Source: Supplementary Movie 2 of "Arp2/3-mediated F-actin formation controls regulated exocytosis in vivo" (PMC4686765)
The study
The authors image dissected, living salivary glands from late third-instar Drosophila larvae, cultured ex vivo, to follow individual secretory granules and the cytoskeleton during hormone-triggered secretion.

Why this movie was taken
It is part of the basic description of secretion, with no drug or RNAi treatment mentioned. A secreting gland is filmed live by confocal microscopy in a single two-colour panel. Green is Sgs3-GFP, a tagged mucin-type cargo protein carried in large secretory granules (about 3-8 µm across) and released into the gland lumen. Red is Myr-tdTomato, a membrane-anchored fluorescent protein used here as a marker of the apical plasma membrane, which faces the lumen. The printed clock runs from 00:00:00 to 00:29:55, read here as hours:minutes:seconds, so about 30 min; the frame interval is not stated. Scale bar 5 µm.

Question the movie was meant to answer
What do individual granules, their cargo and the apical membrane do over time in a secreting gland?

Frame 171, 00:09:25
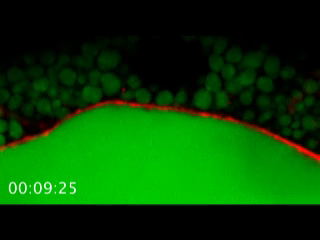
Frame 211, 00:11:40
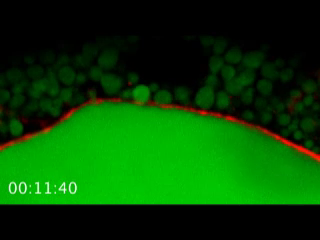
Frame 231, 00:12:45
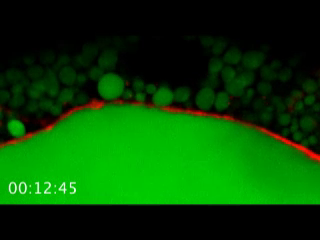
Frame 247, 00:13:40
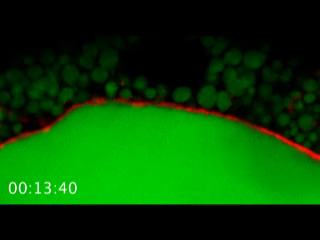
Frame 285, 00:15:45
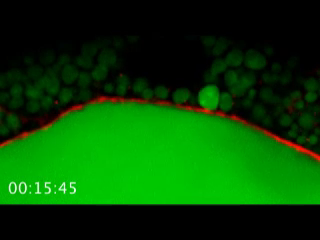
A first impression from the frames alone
A stored granule carries a persistent pair of Myr-tdTomato puncta for more than ten minutes before it brightens, and this granule later stalls. Seen: from about 07:40 to 21:20 one or two small Myr-tdTomato spots stay on the same flank of this dim granule in most sampled frames. They stay with it as it shifts toward the apical membrane and while its neighbour fuses and collapses. The notes did not track them. The spots are not obvious at 22:10, but a spot lies on the same flank at 26:25. Inference: they may be apical-derived membrane left from an earlier incomplete fusion and detachment, or endosomes or lysosomes tethered to the granule. Either could relate to its abnormal release. Chance adjacency to immobile endosomes is the main alternative, and this is one granule.

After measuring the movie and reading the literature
Membrane spots beside one slow-releasing granule
Two small membrane-marker spots sit beside one stored granule for many minutes, but they came from the gap next to it, did not follow it toward the cell surface before release, and a spot there stayed put when it emptied, so they look like separate bodies, perhaps endosomes; whether they have anything to do with that granule's slow release cannot be told from one case.

Two things could not be tested: what the spots are (no organelle marker, one optical plane) and whether they affect release (one slow granule, no perturbation, no other movie with this marker).

Salivary gland cells store glue in large granules that brighten after fusing with the apical membrane, then collapse. The first reader saw two Myr-tdTomato spots staying on one flank of a dim granule that later emptied slowly, and suggested left-over apical membrane or tethered endosomes.

The spots are real: both detectable in 95% of frames 139-385, against a median of zero in 522 control boxes. The slow release is real too: 334 s bright against 27-100 s in 8 hand-picked clear events.

Their history suggests that they are separate bodies. A haze and a spot were in the same pocket beside another granule early on, though the early spot faded. When that granule collapsed, a spot stayed at its shoulder. Spot and haze then crossed the emptied space and merged, and one spot appeared on the studied granule's edge at frames 120-123. In frames 216-312 the granule moved about 2 px apically and the spots did not follow; sideways motion was shared with the neighbour too. As the granule emptied in frames 485-494 a spot stayed in place, then dimmed. This is weaker than continuous tracking, because the pair was mostly lost around frames 400-465.

Some measurements point the other way. In frames 318-383 vertical motion matched the granule (r 0.87-0.89) and not the upper neighbour, and the spot moved outward when the granule widened. Tethering is therefore not excluded. Of 9 clear events, only the slow granule had an adjacent spot in every prior frame (36/36). However, 2 of the 8 quicker granules had one in at least half of prior frames and stayed bright 63 and 83 s. An association with slow release is thus neither shown nor excluded; a cause is not supported by any test.

The simplest explanation is separate membrane bodies, probably endosomes or lysosomes, lodged between granules; that identity is inference. Endosomal puncta separate from granules are known in this gland, and stalling, by another definition, occurs in 4% of wild-type events. What is left as new is one prolonged contact of unknown meaning. Figure 1c, apparently the first granule of this movie, shows a spot remaining after collapse without comment. The passages of the paper read do not discuss it. Supplementary pages were text-searched only.

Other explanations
1. Endosome or lysosome actively tethered to the granule, about 18%. For: long contact, vertical co-motion in frames 318-383, movement outward as it widened. Against: no apical co-motion in frames 216-312; no visible cargo transfer. Not separable from packing in one plane.
2. Membrane on this granule from its own earlier failed fusion, about 4%. For: kiss-and-run exists in this gland. Against: the lower spot arrives from the pocket at frames 120-123, no earlier bright phase was found, and a spot stays behind at collapse.
3. Spots mark or cause the slow release (overlaps others), about 8%. For: of 9 hand-picked clear events the slow one is the only one with an adjacent spot in all 36 of 36 prior frames. Against: 2 of the 8 quicker granules had one in at least half of prior frames (15/30 and 21/36) and stayed bright 83 and 63 s; 4 more had one in 6-11 of 36; 2 had none. One slow event gives no statistical test. The annulus uses the swollen radius and can include neighbours; left-edge event (16,127), 36/36 and 53 s, was excluded because lateral membrane contaminates it.
4. Residue of earlier collapses as source of the spots (compatible with the best explanation), about 25%. For: red spot separating above the membrane after the neighbour's collapse, frames 325-345. Against: haze and spot preceded the first collapse.
5. Noise or codec artefact, under 1%.

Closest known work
Nearest opened: PMC7847263 (passages): in this gland LAMP-GFP puncta and tubules, and Rab7 puncta distinct from mucin granules in controls. Same: small endosomal bodies separate from granules. Differs: other markers, no tracking beside one granule through release. Left as new: only a minutes-long contact of Myr-tdTomato spots with one granule, of unknown identity.
PMC4686765 (opened, source): same data; a spot is visible in Fig 1c but not discussed.
PMC10501449 (opened, passages): wild-type stalling 4%, kiss-and-run 23%; stalling there means actin recruited without release, so not the same definition as slow release here.
PMC7889263 (opened, passages): Rab5CA endosome-like puncta; no granule tracking.
PMC11588341 (opened, passages): same Myr-Tomato line as plasma membrane label; no internal spots in the passages read.
PMC10038153 (opened, passages): nothing matching. PMC10099382, PMC9813115 (search abstract only): crinophagy.

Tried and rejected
Noise (522 control boxes); codec ringing. Detrended jitter correlation: at most 0.35 in absolute value for all pairs, uninformative. Watershed granule size jumps, so template tracking was used for motion. Whole-field spot census contaminated by lateral membrane at both edges. Adjacency census includes luminal false events; 9 clear events were picked by hand, which is not blind. Other movies: different markers, not usable.

